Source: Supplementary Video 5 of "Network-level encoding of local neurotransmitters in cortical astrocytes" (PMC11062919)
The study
The authors use two-photon imaging of mouse visual cortex (V1) astrocytes, in acute slices and in vivo, and test how astrocyte calcium activity relates to GABA and glutamate inputs at subcellular, single-cell and network scales.

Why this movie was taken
It is an example of releasing GABA at one small spot on one astrocyte while filming the surrounding astrocytes. The acute slice expresses the calcium indicator GCaMP6f in astrocytes (brighter when calcium rises) and is bathed in caged GABA (RuBi-GABA, 300 µM), with TTX to block action potentials. A second laser uncages the GABA with ten 100 ms pulses, 100 ms apart; the protocol puts this 2.5 min into a 5 min recording. Single panel of raw fluorescence in pseudo-colour: black/red is low, yellow/white is high. The word GABA and a white arrow pointing to the uncaging site appear once GABA has been released. Imaged at about 1.4 frames per second, 427 frames. Scale bar 50 µm.

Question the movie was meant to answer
Does astrocyte calcium activity change after local GABA release, and if so where, when and for how long?

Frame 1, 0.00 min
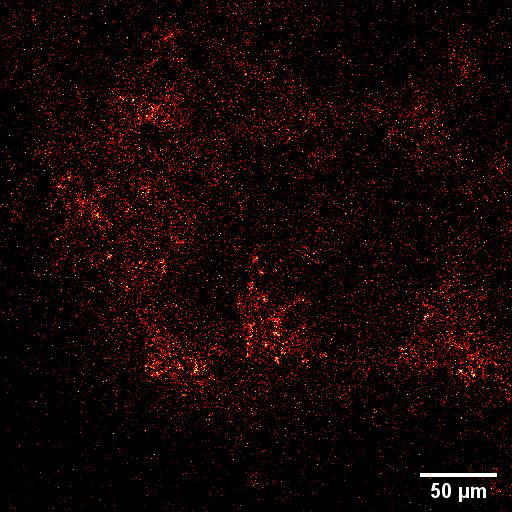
Cortical astrocytes tile this slice of visual cortex, each filling a territory roughly 50 µm across with fine processes that contact synapses, and in cortex generally they are coupled to neighbours through gap junctions. They do not fire action potentials; much of their signalling runs through calcium, often released from the endoplasmic reticulum through IP3 receptors. From other work, GABA can act on them through GABA-B receptors, Gi/o-coupled yet able to raise calcium, and through GAT transporters. The experiment will free GABA at one spot on one astrocyte and ask whether calcium changes only there, across that cell, or also in neighbours that receive little or no GABA directly. TTX blocks neuronal spiking, so a response is less likely to be relayed by neuronal firing.

At present the network is at baseline, before release: no GABA label or arrow is shown, and GCaMP6f is dim across most of the roughly 330 µm field. A few patches of astrocyte territory stand out, most clearly one with bright, strand-like processes in the lower centre, with weaker ones beside it and toward the upper left. These could reflect spontaneous calcium activity in processes or simply more indicator there; one photon-limited frame cannot separate the two. Only change over time will.

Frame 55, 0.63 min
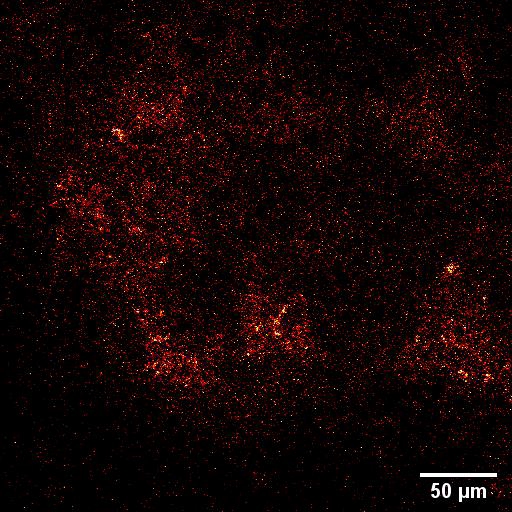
The astrocytes are signalling on their own before any GABA is released, in small local calcium events within their processes. At the edge of the upper-left territory, a site a few micrometres across lights at about 0.15 to 0.25 min. Activity then appears at a second site roughly 10 µm away, twice between about 0.23 and 0.49, before the first fires again, strongest near 0.54 and still lit at 0.63. Two close sites taking turns would fit separate release sites in one process. In the lower-centre astrocyte, the strand bright at the start has dimmed, while a different branch is now lit.

This partly settles the earlier question: the shifting hot spots are probably spontaneous calcium activity, since clustered, recurring signal is hard to explain by photon noise. The diffuse glow of each territory stays fairly steady, so it more likely reflects resting calcium and indicator level. A spot above the right-hand territory lights from about 0.43 min and is still bright now, so it too is a real event.

No event spreads across a whole cell or visibly into a neighbour. In other work, such events arise from ER release or calcium entry, often without neuronal spiking, and TTX is present here. Any GABA effect must exceed this ongoing activity.

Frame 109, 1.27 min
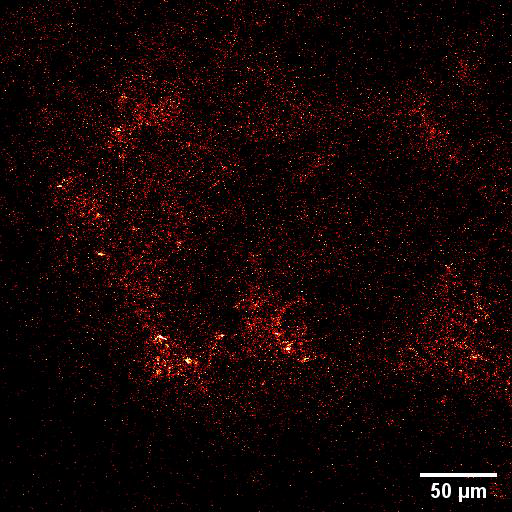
The astrocytes are still at baseline, and their spontaneous calcium signalling continues as separate hot spots with their own timing. In the lower-centre astrocyte, the branch lit earlier fades, then a streak lights near the right-hand edge at about 0.96 min. Within about 2 s a brighter cluster ignites some 13 µm further in. That order could be calcium-induced release passing inward between nearby sites, or two sites firing one after the other. The inner cluster is still lit, though weaker, at 1.27, so this event lasts at least 17 s. In the neighbour to its left, a small spot stays lit from about 0.8 min onward, while a spot near the left-hand territory appears near 0.7, is lost, and returns by about 1.0.

A short process between the two lower astrocytes lights from about 1.15 min, but no front links it to either cell, so coincidence is as likely as spread. The spot above the right-hand territory stays lit until about 1.2 min, an event of more than 40 s.

Durations from seconds to most of a minute, and reuse of the same sites, would fit local ER release, though calcium entry is possible. Later GABA effects must be judged against this uneven activity.

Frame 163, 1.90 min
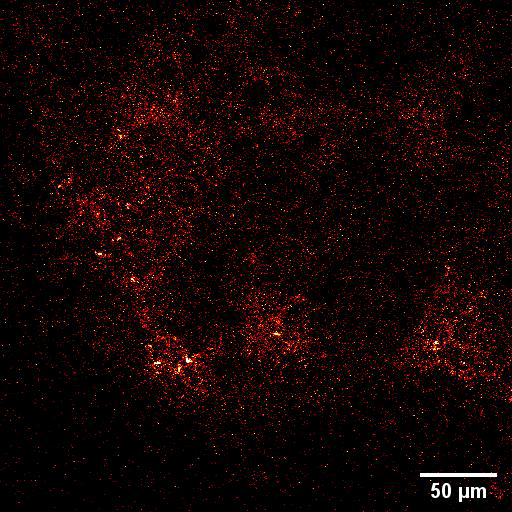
The astrocytes remain at baseline, before any GABA label, and their spontaneous calcium signalling now includes a site that fires repeatedly. Just above the lower-centre astrocyte, one spot flashes near 1.29, 1.48 and 1.73 min, each time for about 5 s. Such short, confined, repeated flashes would fit local release in a process with rapid clearance and recovery within 10 to 15 s.

Within the lower-centre cell, an upper branch brightens with the second flash. At the third, a larger domain on the left of the cell peaks near 1.74 min and a spot at its lower-left tip lights, but no front joins these sites. The cell can therefore engage several domains at nearly the same time without added GABA. The cluster toward its lower right weakens after 1.48 and is gone by 1.90.

Elsewhere, the process of the lower-left astrocyte that faces this cell flares at 1.63 to 1.71, and an isolated spot about 75 µm above the lower-centre cell lights for a frame or two at 1.68. By contrast, a spot in the lower-left astrocyte and one near the left-hand territory stay lit for most of the interval; they may be sites of high resting calcium or dense indicator. No whole-cell or network wave appears.

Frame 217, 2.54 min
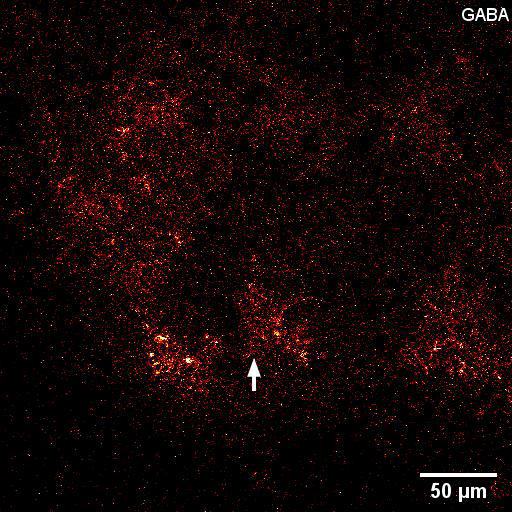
The system has just passed from baseline to stimulus: GABA has been freed beside the lower-left edge of the lower-centre astrocyte, and its calcium has not yet responded. The whole field brightens faintly for about 2 s from 2.50 min, matching the length of the pulse train, so this is probably uncaging light and not calcium. By 2.54 it is over, no flash marks the arrow site, and no wave crosses this cell or enters its neighbours. In a companion recording from the same study, another astrocyte lit at the GABA site within about 4 s, so it is early but not far too early to see a response.

The hot spots now lit cannot be credited to GABA. In this cell, sites within about 15 µm of the release point were firing from roughly 2.43 min, before the pulses; a spot even nearer had been lit at about 2.0 to 2.2, and the lower-right edge near 2.17 to 2.36. In the lower-left neighbour, the upper spot was also present near 2.1, and that cell's overall signal has been creeping up through the baseline. The right-hand astrocyte had its own spontaneous rise around 2.0 to 2.2. A single later flash near the arrow would therefore be weak evidence; a sustained or widespread rise would be more convincing.

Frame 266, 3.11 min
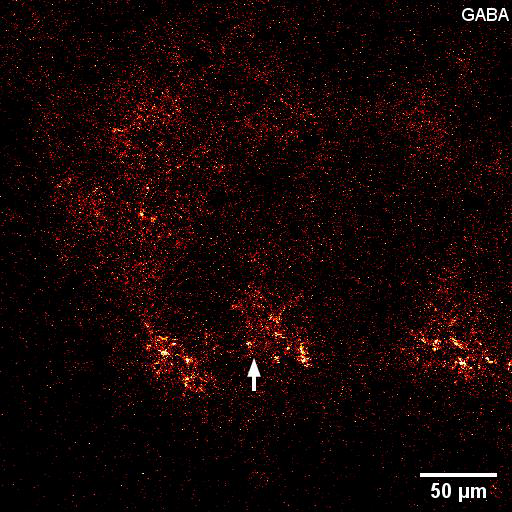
The targeted astrocyte becomes clearly more active, but as separate hot spots in its processes and not as a wave from the GABA site. A right-hand process lights at about 2.57 to 2.71 min and fades. The sharper rise begins near 2.82, about 20 s after release, when the central branch roughly 27 µm from the arrow flares. The lower-right edge, about 33 µm away, follows: its outer end glows first, and by 2.91 it is strongly lit along its length. Both domains were active at baseline, but their bright calcium signals now come close together. Small spots beside the arrow and along the lower border light only from about 3.03.

This differs from a companion recording, where another astrocyte responded first at the release site and within about 4 s. A delayed, off-site start would fit receptor signalling that raises release probability where stores are most excitable; in prefrontal astrocytes GABA-B calcium signals depend on stores and the PLC/IP3 pathway (PMC12257579). Spontaneous timing is still possible.

The neighbours are less clear. The lower-left astrocyte lights more processes from about 2.85, but it was already rising before GABA. The right-hand one, over 100 µm away, has a row of hot spots at 3.11, and a site about 118 µm away in the territory above the lower-left cell lights from 2.97. No front links them to the targeted cell.

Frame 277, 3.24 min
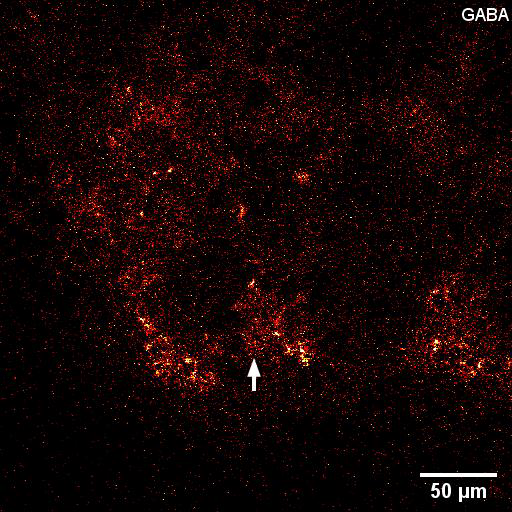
Calcium activity is now sustained in the targeted astrocyte about 40 s after GABA release, long after the 2 s uncaging train ended. Its lower-right edge stays lit throughout, a spot just inside it brightens by 3.24 min, and a site at the cell's upper tip lights at 3.22, while the small spots beside the GABA site and along the lower border fade. So far the response is not centred on the release point. The edge has been lit for over 20 s, longer than its own baseline events, which supports a real increase without proving a GABA effect.

The neighbours remain engaged but are weaker evidence. The lower-left astrocyte stays active and lights an upper process from 3.19, yet its overall signal is only continuing the climb that began before release. The right-hand astrocyte flares at 3.13, then recruits its upper part from about 3.22. Spots roughly 95 and 120 µm from the release site ignite at 3.19 and 3.22; the nearer one had also flashed briefly at baseline. No front joins any of them. Such scattered recruitment would fit a signal passed between cells, perhaps through gap junctions, that raises the probability of local store release, but spontaneous coincidence is not excluded.

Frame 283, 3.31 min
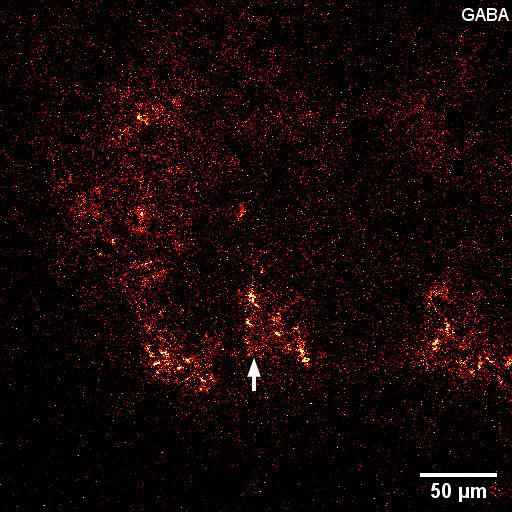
The targeted astrocyte now recruits its release-side edge, about 45 s after uncaging. Along its left edge, sites roughly 10 and 25 µm from the arrow brighten almost together at 3.25 to 3.27 min, and one about 40 µm away flares 1 to 2 s later, at 3.30, as the nearest site weakens. Outward calcium-induced release along ER is one reading. However, the cell's upper tip, further out still, had already lit at 3.22, the two nearest sites cannot be separated at this frame rate, and the site nearest the arrow had flashed alone near 3.1. Independent sites made more excitable at the same time therefore explain the pattern as well as a wave does. GABA itself has probably dispersed by now, so lasting downstream signalling would be needed to sustain the activity.

The lower-right edge stays lit while this happens, so the cell is adding domains to those already active. Neighbours stay engaged: the right-hand astrocyte's lower-right row is strong near 3.27, and the lower-left cell remains active. Further up, a site about 118 µm away peaks near 3.30 and an upper-left one ignites then. The distant spot 120 µm away is already lost, while the one 95 µm away stays lit. No front connects the cells.

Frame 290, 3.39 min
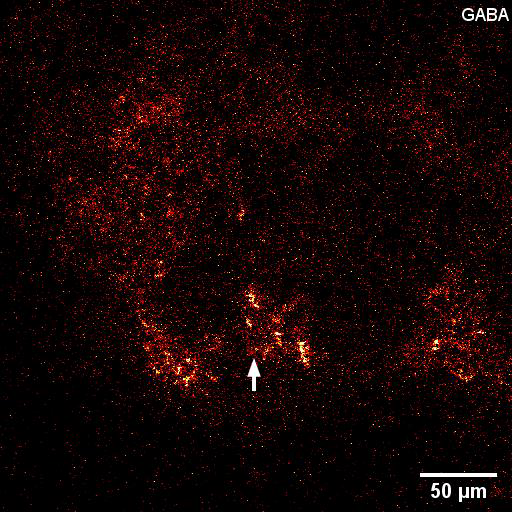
The targeted astrocyte keeps several process domains active together about 50 s after uncaging, and it is recruiting more of itself. The left-edge process stays lit about 25 and 40 µm from the release site. The central branch lengthens downward from 3.36 min, the lower-right edge intensifies by 3.38, and a short stretch within about 10 µm of the arrow brightens at 3.38 to 3.39.

The left-edge sites persist together after igniting, with no activity moving on beyond them. This favours local release sites with their own timing over a travelling wave. Persistent IP3 production with repeated store release or refilling could sustain them, though this movie cannot show that.

The neighbours diverge. The lower-left astrocyte remains strong, its activity shifting toward its lower border, while the right-hand cell's lower-right row weakens. The upper-left spot dims, and one left-hand spot weakens as others appear near 3.37, while the site 95 µm from the arrow stays lit. The network is therefore changing unevenly, not in synchrony.

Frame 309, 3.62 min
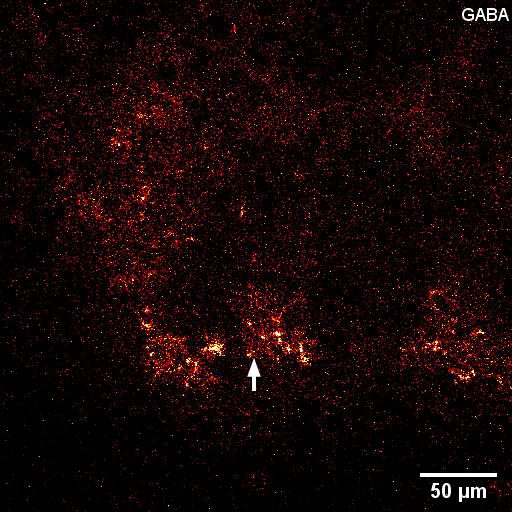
The targeted astrocyte is still active more than a minute after uncaging, but its calcium activity has moved between process domains instead of spreading outward. The left-edge process fades from 3.43 min, leaving only a small spot by 3.62. Meanwhile sites between the central branch and the lower-right edge light from 3.46, forming a broken chain that persists. Both ends were already active, so this looks like local recruitment, probably by ER release, more than a wave from the GABA site. The upper-right process flares again at 3.54 to 3.58, and a small spot beside the arrow lights by 3.62.

The lower-left neighbour quiets around 3.46 to 3.50, then reignites at its lower border and in the process facing the targeted cell, brightest at 3.62. That process also fired at baseline, so its activity does not prove transfer between cells. The right-hand astrocyte strengthens again from 3.50, so its earlier weakening was a lull, not the end of its activity. Prolonged, uneven reactivation fits a raised probability of local release, while the upper-left territories show only brief spots.

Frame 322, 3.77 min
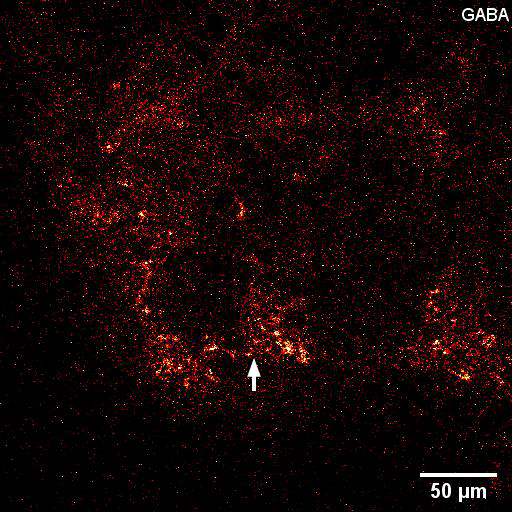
The targeted astrocyte has now brought its release-side border into the response, about 70 s after uncaging. Several small sites between the arrow and the lower border light together: one right beside the arrow, lit from about 3.56 to 3.78 min, and others about 10 to 15 µm away, strongest near 3.66 and dimming by 3.75. Meanwhile the chain between the central branch and lower-right edge persists, then brightens and nearly joins up by 3.77. Activity is thus spread over many domains of the cell, with the strongest still away from the release point, probably through repeated store release.

The lower-left neighbour shows faster turnover: its lower border flares at 3.66 to 3.69 min and fades by 3.72, while the process facing the targeted cell stays lit but weakens. A thin broken line of signal spans the gap between these cells at 3.77, but with one view and no direction it does not show transfer.

Above the lower-left cell, a strand brightens at its lower end by 3.74 and is lit over roughly 30 µm at 3.77. It was already glowing faintly, so local recruitment is as likely as a wave. The right-hand cell stays active, and a site about 95 µm from the release point remains lit. Network engagement is still asynchronous.

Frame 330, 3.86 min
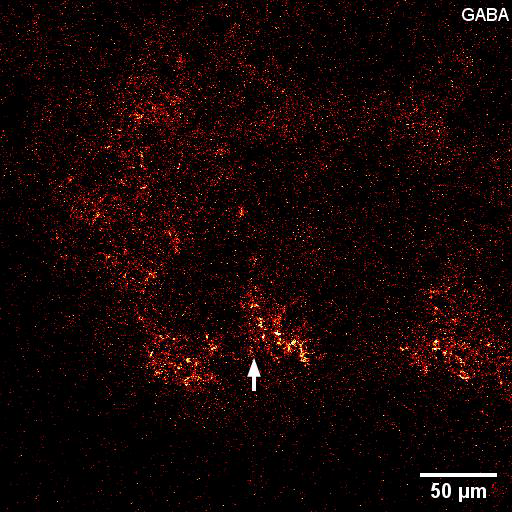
The targeted astrocyte broadens its response about 80 s after GABA release by re-engaging processes on its left side while its established domains stay active. A process just inside the left edge, about 20 to 25 µm from the arrow, ignites at 3.77 to 3.80 min, as does a site at the cell's upper tip, nearly 50 µm away, which is lost again within about 3 s. They appear almost together, without an ordered front. The inner process then lengthens by roughly 10 µm toward the release side by 3.85, slow enough to be site-to-site recruitment, while the spot beside the arrow fades. This process also lit near 2.9 min, so its return supports repeated local release from a primed cell, probably after store refilling or recovery of the release channels.

The strand above the lower-left astrocyte dims from 3.78 to about its baseline level by 3.86, apart from one lingering site, without visibly passing calcium onward. The thin line between the two lower cells breaks up within a few seconds, which weakens the case for transfer there. The lower-left and right-hand astrocytes remain active, while the site 95 µm away persists but dims. Cells and domains therefore still rise and fall on their own timing.

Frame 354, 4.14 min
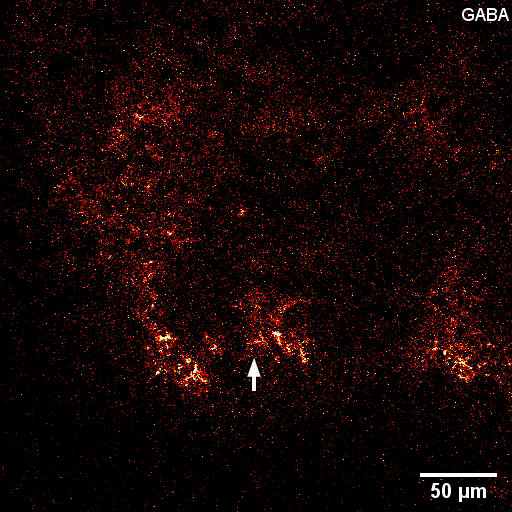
About 100 s after GABA release, the network is still active, and the strongest new recruitment is outside the targeted astrocyte. In the territory above the strand, 100 µm or more from the arrow, several separate spots light at about 3.97 to 4.10 min, raising that territory's overall signal above anything it showed at baseline. They come on at scattered places with no front, so they look like many sites made likelier to fire. The strand above the lower-left neighbour, much dimmer at 3.86, re-lights at both its upper and lower parts by about 4.00 and is active over roughly 45 µm at 4.14. The lower-left cell flares at its lower border from about 3.92, then lights a spot where the strand meets it, so the strand may be one of its processes.

In the targeted cell, the inner left process fades by about 4.05, while the central branch and lower-right edge persist. The upper-right process returns from about 4.00, and a stretch 10 to 13 µm from the arrow brightens by 4.14. Repeated reuse of sites probably reflects cycles of store release and recovery. The right-hand astrocyte shifts activity from its upper part to its lower-right row, and the site 95 µm away persists.

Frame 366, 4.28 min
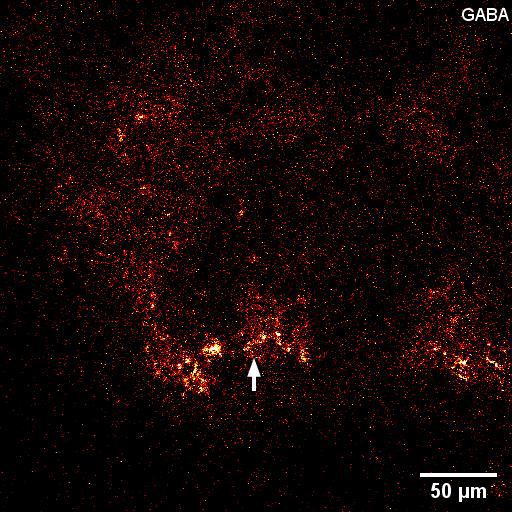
The lower-left astrocyte concentrates its activity in the process facing the targeted cell, about 105 s after GABA release. Already lit at 4.14 min, this process builds from 4.21 and by 4.28 is a compact, intense domain roughly 25 to 30 µm from the release site. A rise over several seconds in one place would fit repeated release from clustered stores.

Meanwhile the targeted astrocyte strengthens the stretch 10 to 15 µm from the arrow from 4.17. By 4.24 this forms a broken arch with the central branch and lower-right edge, while the upper-right process fades. The release-side processes are thus more engaged than at 3.77. They brighten before the neighbour's flare, which would fit signalling across the contact, but no front crosses the gap and this neighbour's process was active long before.

The strand above the lower-left cell peaks near 4.17 and then dims only a little, its string of small sites still lit at 4.28, while the spot at its base is lost after about 4.24. Strand and base therefore need not rise and fall together. The right-hand astrocyte stays active, mainly in its lower-right part.

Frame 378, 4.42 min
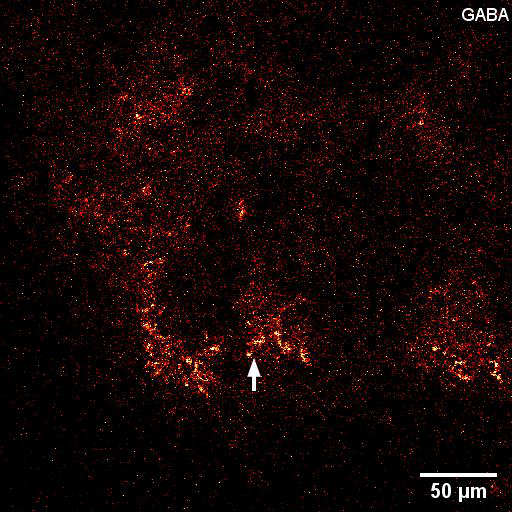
Nearly two minutes after GABA release, the astrocytes keep their active domains, with the balance shifting among them. The lower-left neighbour's process facing the targeted cell loses about a third of its rise within 4 s of its peak, then stays lit well above its resting level. Partial clearance with continuing release would explain this better than a complete shut-off. The targeted cell's arch also persists throughout. Both sides of the contact thus remain active together, but the neighbour's surge and decline have no clear counterpart in the arch, so tight coupling between them is not shown.

The strand above the neighbour strengthens again. Its lower part brightens by 4.35 and its upper end at 4.38 to 4.40, until about 45 µm is active. Parts of the upper strand were already lit, so staggered reactivation of local sites is as likely as an upward wave.

In the targeted astrocyte, a spot within about 5 µm of the arrow ignites at 4.40 to 4.42, but this area also fired at baseline. The site 95 µm away brightens from 4.40, and the right-hand astrocyte remains active, so distant engagement has not ended.

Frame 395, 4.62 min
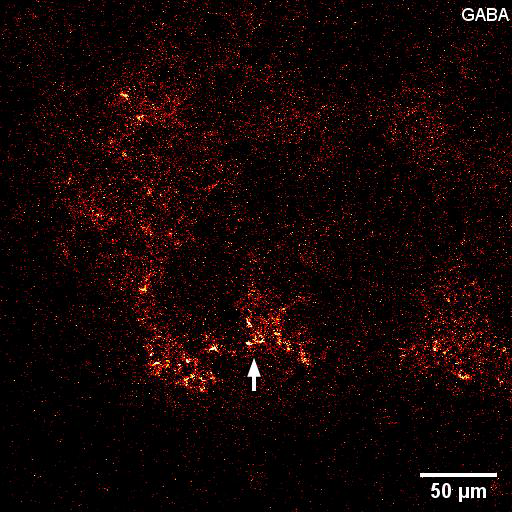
More than two minutes after GABA release, the targeted astrocyte adds further release-side sites to the stretch near the arrow, which has stayed lit since about 4.12 min. A left-edge site near 25 µm lights at 4.47 and stays on through 4.62, and one near 40 µm flares for only a few seconds around 4.59. The central branch and lower-right edge remain active. This outward order would fit calcium-induced release from site to site, but the steps are tens of seconds and then several seconds apart, and no calcium signal is seen crossing between sites, so separately recovering stores remain as likely. The main focus of the cell's activity now lies nearer the release point than in the first minute, probably because different domains take over as others tire.

The strand above the lower-left astrocyte dims from 4.46 but stays above its baseline level, with one brighter spot by 4.62; that cell's border and facing process remain active. The site 95 µm away goes out at about 4.45 after roughly 75 s of nearly unbroken activity, while another, about 115 µm from the arrow, lights briefly near 4.50. The right-hand astrocyte stays active, and an upper-left spot ignites at about 4.56, again without a connecting front.

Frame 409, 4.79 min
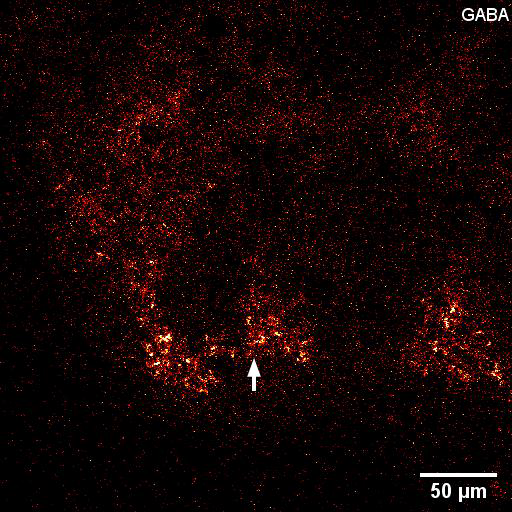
About 2 min 15 s after GABA release, the neighbours still recruit new domains while the targeted astrocyte holds its release-side activity and only begins to lose its nearest part. In that cell, the stretch about 12 µm from the arrow and the 25 µm left-edge site stay lit together; by 4.79 min the end nearest the release site dims, while the rest and the lower-right edge persist. Sites that stay active together do not behave like a passing wave, which weakens the reading of outward spread at 4.5 min. In the gap between the two lower cells, a spot about 14 µm from the arrow lights from about 4.72. It lies between the neighbour's facing process and the targeted cell, so it marks a possible contact, but it also fired alone at baseline. A process roughly 60 µm above the arrow lights briefly at 4.71, without an evident link to the cell below.

The lower-left astrocyte ignites its upper border, near the base of the strand, by 4.73 and holds it through 4.79, while the strand stays patchy. The right-hand astrocyte lights an upper-right spot at 4.68 to 4.75, then an upper central cluster about 130 µm from the arrow. The upper-left spot is gone by 4.68. Prolonged store release in neighbours may outlast the GABA itself, though spontaneous activity could contribute.

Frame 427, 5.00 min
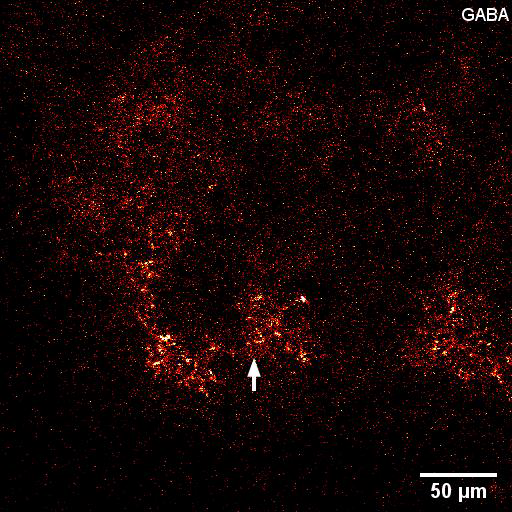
Two and a half minutes after GABA release, as the recording ends, the network has not settled back to its early baseline. The targeted astrocyte loses its 25 µm left-edge site by about 4.93 min, while its central branch, lower-right edge and a stretch near the arrow stay active. In the last frames a left-edge site about 40 µm from the arrow and the upper-right process, about 50 µm away, ignite. No front leads to either, and both have flared before, so local store release again fits best.

In the strand above the lower-left neighbour, a lower stretch peaks at 4.82, an upper one lights by 4.89, and sites higher still join by 5.00, when the strand's signal is the highest of the whole recording. This upward order could be slow spread, although its base stayed lit throughout. The right-hand astrocyte's upper cluster shrinks to one bright spot, and a site about 120 µm from the arrow that also fired at baseline stays lit though dimmer.

The movie therefore suggests a delayed, prolonged, uneven increase in the targeted cell, with scattered activity beyond it. The lower-left cell was already rising before release, so its share is hardest to assign. Without receptor block or an uncaging control, GABA's role and the route between cells remain inferred.

